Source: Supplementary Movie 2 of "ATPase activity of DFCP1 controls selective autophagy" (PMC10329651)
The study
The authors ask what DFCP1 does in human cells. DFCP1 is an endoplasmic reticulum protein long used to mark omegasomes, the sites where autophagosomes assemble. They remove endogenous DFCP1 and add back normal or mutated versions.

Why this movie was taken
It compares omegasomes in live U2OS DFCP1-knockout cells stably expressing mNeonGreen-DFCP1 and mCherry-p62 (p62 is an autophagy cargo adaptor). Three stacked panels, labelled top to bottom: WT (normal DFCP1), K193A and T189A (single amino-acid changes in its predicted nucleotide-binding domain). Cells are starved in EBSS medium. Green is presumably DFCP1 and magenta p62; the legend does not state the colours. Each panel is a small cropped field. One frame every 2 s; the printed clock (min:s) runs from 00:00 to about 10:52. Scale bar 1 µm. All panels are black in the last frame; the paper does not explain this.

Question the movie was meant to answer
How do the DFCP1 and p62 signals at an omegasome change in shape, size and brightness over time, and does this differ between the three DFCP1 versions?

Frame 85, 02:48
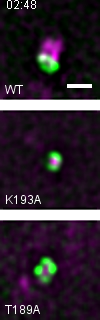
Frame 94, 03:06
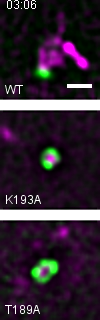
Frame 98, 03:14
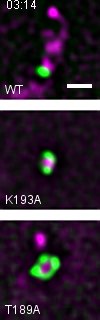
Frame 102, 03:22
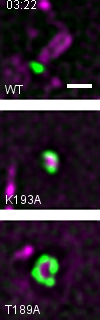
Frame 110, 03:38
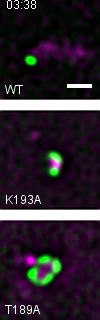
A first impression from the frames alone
DFCP1 and p62 switch quickly from concentric to polarised, at different ages but at a similar speed. In both sites p62 first lies inside or along the inner face of DFCP1 (WT 02:10-02:28, K193A 04:20-05:16). Within roughly 20 s or less, p62 then forms a body or curved back on one side, and DFCP1 is confined to the mouth or arms (WT by 02:46, K193A by 05:34). In K193A, DFCP1 largely disappears from the convex back that it had outlined. The switch comes about 3 min later in K193A but looks equally fast. This suggests a discrete step, such as a phagophore bulging out of the omegasome plane or DFCP1 clearing to the rim. If so, the mutation may delay entry into the step rather than the step itself. That reading is inference. Rotation of a fixed cup into side view is the main alternative, and there is only one site per version.

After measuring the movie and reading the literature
Cargo pocket leaves the DFCP1 ring, already described
At sites where autophagosomes form, the cargo-adaptor signal moves from inside the DFCP1 ring to one side of it; the paper already describes this as the growing membrane pushing out of the ring, and the added claim that it is late but equally fast in the mutant is not supported by the few sites shown.

What could not be tested comes first. There is no live 3D, and each movie shows one site per DFCP1 version, so neither a genotype effect nor the cause can be settled here.

An omegasome is the ER ring inside which an autophagosome grows. In the wild-type and K193A panels (2 of 2 sites cited), p62 first lies within or along the DFCP1 ring and later forms a pocket on one side, with DFCP1 at the mouth. The distance between the two signals rises from 0.10 to 0.58 um in wild type and from 0.03 to 0.52 um in K193A. DFCP1 at the brightest p62 pixels falls from 0.64 to 0.14 and from 0.61 to 0.04 of ring level. LC3B behaves likewise at three further sites in Movies 3 and 4. The two T189A sites gave no usable transition. Movie 1 is the same wild-type event again.

The main doubt was that a fixed cup merely rotated. Orientation does change near the switch. I therefore compared frames with the same projected ring shape before and after it. The offset was larger afterwards in 94 of 94 matched frames at 5 of 5 scorable sites. Raw values at the LC3B K193A site still overlap slightly, and projected shape is only a proxy for tilt. Rotation alone is unlikely.

Equal speed is not confirmed here. The 20-80% rise takes 18-22 s in wild type and 28-62 s in K193A, and K193A DFCP1 is only partly cleared by 05:34. Some measurements do favour the first reader. K193A switches later in 2 of 2 same-movie pairs, and in Movie 4 it is about as fast as wild type. The reviewer reply gives a later diameter peak for K193A, 235 against 188 s. Against that, a Movie 3 wild-type site switches later than the Movie 4 K193A site. In the paper's larger samples, expansion and maturation do not differ significantly while constriction lengthens (Fig. 3e; Fig. S4k).

The event itself is already in the source paper: a p62- and LC3B-labelled phagophore 'extrudes out of the ring and forms a pocket', which starts constriction. Fig. 3a-c, Fig. 6 and Fig. S4 show it, and the authors' commentary repeats it.

Seen: separation of p62 or LC3B from DFCP1. Inferred: phagophore extrusion, supported by the paper's 3D SIM. Untested: active DFCP1 clearing, and separate control of onset and speed. Only rough durations at five sites are left as new, too few for a claim.

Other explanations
1. Pure rotation of a fixed cup, about 5%. For: orientation changes around the switch and the offset direction reverses. Against: 94 of 94 aspect-matched frames at 5 sites; 3D SIM. Not excluded by live 3D, which does not exist here.
2. DFCP1 clearing from the back without the phagophore moving, about 5% alone, plausible as a component. For: DFCP1 at the p62 core falls 0.64 to 0.14 (WT) and 0.61 to 0.04 (K193A). Against: p62 forms a protruding hollow pocket.
3. K193A delays entry but not the step itself, about 8%.
 For: K193A switches later than WT in 2 of 2 same-movie pairs (Movie 2: 322-352 versus 152-158 s; Movie 4: 204-210 versus 70-94 s); Movie 4 K193A is about as fast as WT or faster (4-32 versus 16-52 s, strongly threshold-dependent). The reviewer reply reports time to maximum diameter 235+-24 s (K193A) versus 188+-9 s (WT), non-overlapping intervals.
 Against: K193A is slower in Movie 2; a Movie 3 WT site starts at 248-272 s, later than Movie 4 K193A. In manual scoring of 47-99 WT or K193A events per phase, expansion and maturation do not differ significantly and constriction lengthens (Fig. 3e; same in the knockdown system, Fig. S4k).
4. Noise, splice or passing particles, under 2%: the change lasts tens of frames and recurs.

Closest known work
PMC10329651 (source, opened): the same event, named extrusion and used to split the phases, with population durations. Differs: does not time the separation itself, in the parts read.
PMC10761139 (opened, authors' commentary): at maximal size 'the phagophore starts to extrude'; mutants form omegasomes with similar kinetics but constrict late. Differs: no per-site timing in the passages read.
PMC9562894 (opened): cites live imaging that the phagophore is still open when the omegasome is largest (~1 um), and adds CLEM. Differs: no p62 or DFCP1-mutant kinetics in the passages read.
PMC11555699 (opened, review): repeats the extrusion idea, citing a study of DFCP1 as an omegasome-constricting ATPase. Differs: no new data on this step.
Left as new: only rough transition durations at five sites, too few for a claim.

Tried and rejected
- Fixed-cup rotation as a sufficient cause: rejected by aspect-matched offset in 94 of 94 frames, 5 sites; live 3D cannot be tested.
- Movie 1 as a replicate: same event, 6 frames apart.
- T189A timing: no stable fit at either site.
- Single-threshold durations: K193A separation rise moves from 62 to 28 s with threshold, Movie 4 K193A from 32 to 6 s, so ranges are given.
- First-pass sigmoid for Movie 4 K193A (16+-10 s): poorly constrained because late frames scatter.

